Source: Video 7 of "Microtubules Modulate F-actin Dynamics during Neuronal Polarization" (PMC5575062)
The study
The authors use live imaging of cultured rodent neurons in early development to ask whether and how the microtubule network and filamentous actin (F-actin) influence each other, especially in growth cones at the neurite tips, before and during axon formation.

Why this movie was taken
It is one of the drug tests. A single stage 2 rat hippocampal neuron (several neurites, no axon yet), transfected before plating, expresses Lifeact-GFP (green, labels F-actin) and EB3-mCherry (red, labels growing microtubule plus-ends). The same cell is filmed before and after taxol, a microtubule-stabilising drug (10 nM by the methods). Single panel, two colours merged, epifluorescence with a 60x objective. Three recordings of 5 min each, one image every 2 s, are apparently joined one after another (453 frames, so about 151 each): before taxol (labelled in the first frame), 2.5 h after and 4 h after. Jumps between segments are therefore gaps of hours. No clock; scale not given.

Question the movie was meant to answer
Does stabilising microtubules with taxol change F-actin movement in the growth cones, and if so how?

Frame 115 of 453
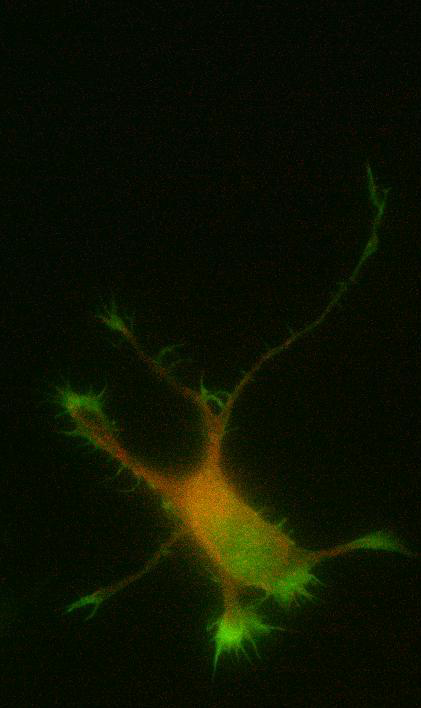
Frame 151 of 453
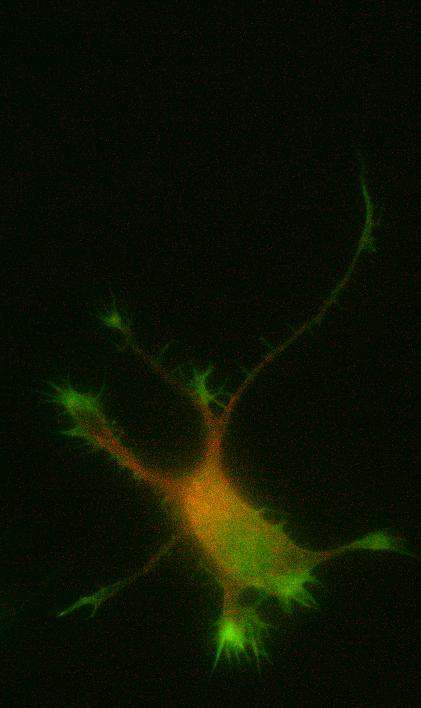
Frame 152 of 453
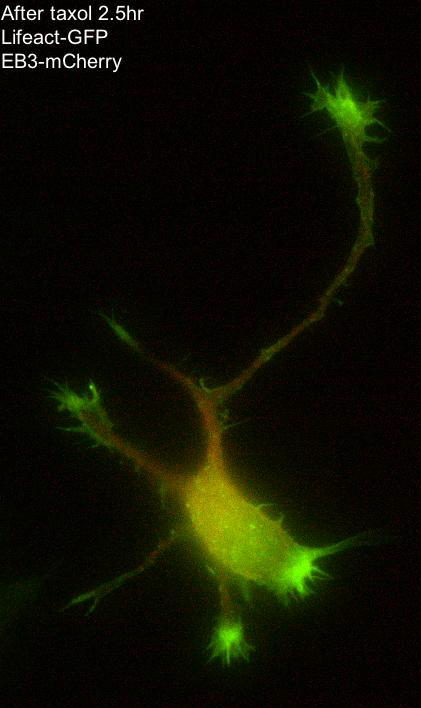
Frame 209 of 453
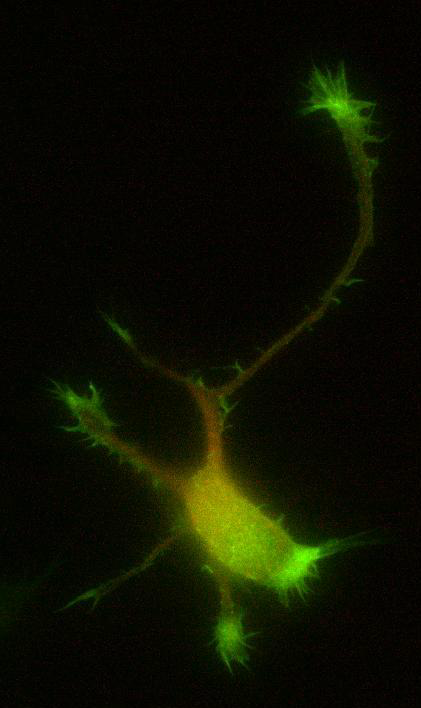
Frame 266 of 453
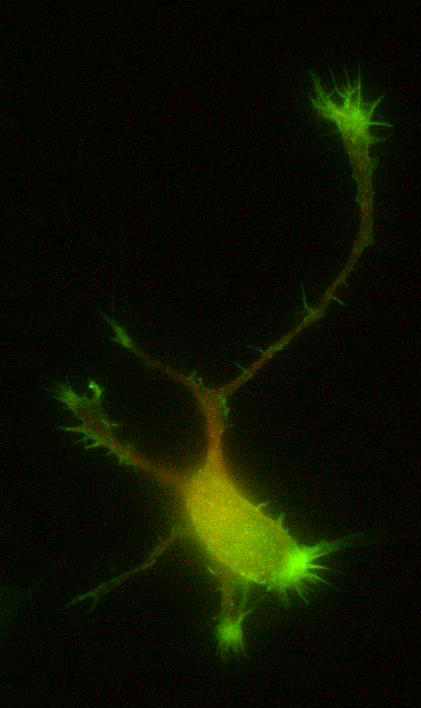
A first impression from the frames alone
Rearward actin flow and F-actin rise strongly in one cone only, while outward EB3 comets fade. The notes estimate rearward flow as about doubled in the longest neurite's cone at 2.5 h and 4 h, slightly faster in the thick neurite, unchanged at the soma edge and not lastingly raised in the short neurite. The frames show the same cone change from a slender tip to a broad, Lifeact-rich fan. A drug that reaches the whole cell would be expected to act on every cone. The selectivity suggests that cone state, such as local stable microtubules or delivered actin regulators, decides whether microtubule stabilisation is converted into faster actin flow. Normal axon-like maturation of this neurite is an equally open explanation.

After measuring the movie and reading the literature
After taxol the long tip's actin speeds most
In one taxol-treated neuron the tip of the longest neurite became a large, actin-rich fan with faster inward actin flow, two of four other sites sped up only briefly, and the moving dots that mark growing microtubule ends faded in both neurites measured, but without an untreated comparison cell the cause is unknown.

No vehicle-treated cell exists in these movies, so whether taxol or ordinary growth changed this neuron cannot be settled. Everything below is one cell.

The first reader saw actin flow and F-actin rise in one cone only while EB3 comets fade, and inferred that local cone state decides whether microtubule stabilisation becomes faster flow.

The change in the longest neurite is real. Its tip goes from a slender process to a broad fan. Lifeact relative to the soma rises about sevenfold, a large rise in 1 of 6 sites, while the bottom cone loses half. Flow rises from 2.6 to 4.7 and then 4.2 um/min. The estimator passes a synthetic test and detects the nocodazole slowdown, but filter choice moves single values widely and an alternative slope measure does not separate 4 h from baseline.

"One cone only" holds in part. At 2.5 h, 3 of 5 sites rise with intervals above one: long 1.8x, thick 1.3x, bottom 1.25x. At 4 h only the long cone does, 1 of 4. The authors' Fig. 5b, from this cell, shows kymographs steepening in both the long and bottom cones.

The baseline is unsteady. Before taxol the long tip's flow falls from 4.8 to 0.3 um/min within five minutes. Its first 48 s already match the post-taxol speed. The tip's area stayed steady, so this is not shrinkage; bending out of the measured rays may contribute.

EB3 comets fade in 2 of 2 shafts, and adding the old comets to the later recordings brings tracks back in 4 of 4 tests. A looser threshold did not show the fall.

I infer an overlap of a modest taxol effect beyond one cone with ordinary enlargement of the leading neurite during the unfilmed hours, at about 0.6. An untreated neuron does the latter (Video 4). Against it, only the long cone stays raised at 4 h, and an untreated cell's longest cone was not its fastest. Cone selectivity stays possible at 0.2; nothing in the movie marks stable microtubules or actin regulators.

The flow rise is in the paper (4.73 to 5.73 um/min, ten cells). A study of unpolarised hippocampal neurons reports that 50 nM taxol changes both microtubule polymerisation and actin bursts. What remains is that comets fade while flow is not lost, against the paper's comet-flow correlation across untreated cones. Testing it needs comets counted at each cone neck, with flow in the same cones, in vehicle and taxol.

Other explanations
R1: cone-selective response set by local cone state (the first reader's view). For: largest ratio, and the only one resolved at 4 h (1 of 4). Against: overlapping intervals at 2.5 h; the authors' kymographs 2 and 4 steepen in the bottom cone too. No marker of stable microtubules or actin regulators is in the movie. About 0.2.
R2: normal maturation or an actin wave alone, no taxol role in this cone. For: untreated waves drive neurite growth (PMC4805541); Video 4. Against: comets fade as expected of the drug, and two other cones rise too. No wave was filmed reaching the tip. About 0.15.
R3: imaging artefact. Against: soma-normalised Lifeact rises sevenfold, area four- to fivefold, filopodia are sharp. For: display scaling differs and flow values depend on filter choice. About 0.05.

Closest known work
Nearest: PMC5575062 (source, opened). Same cell, same flow rise, in two cones. Left as new: only the comet fading with kept or raised flow in one cell.
PMC4805541 (opened, taxol passages): in unpolarised hippocampal neurons 50 nM taxol affects microtubule polymerisation and gives non-processive actin bursts, versus DMSO. Same: both systems change. Differs: five times the dose, actin waves, no per-cone flow in the passages read.
PMC12876149 (opened, no taxol match). PMC6056669 and PMC5741660 not opened (search openings only).

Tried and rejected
Structure-tensor slopes were coded but dropped for space-time correlation, which was tested on synthetic data and nocodazole. A comet threshold of 2 grey levels showed no clear fall; I judged that it merged tracks and used 3 and 4 instead, a choice made after seeing the counts. Raw Lifeact brightness was rejected because display scaling differs. One Video 9 control cone read near zero (0.35) and was not used, and Video 5 and 9 speeds assume this movie's pixel size. Size as the driver of flow is not supported within the baseline, where area was steady while flow fell. Not run: comets at cone necks, area-matched cones, lower-left flow.

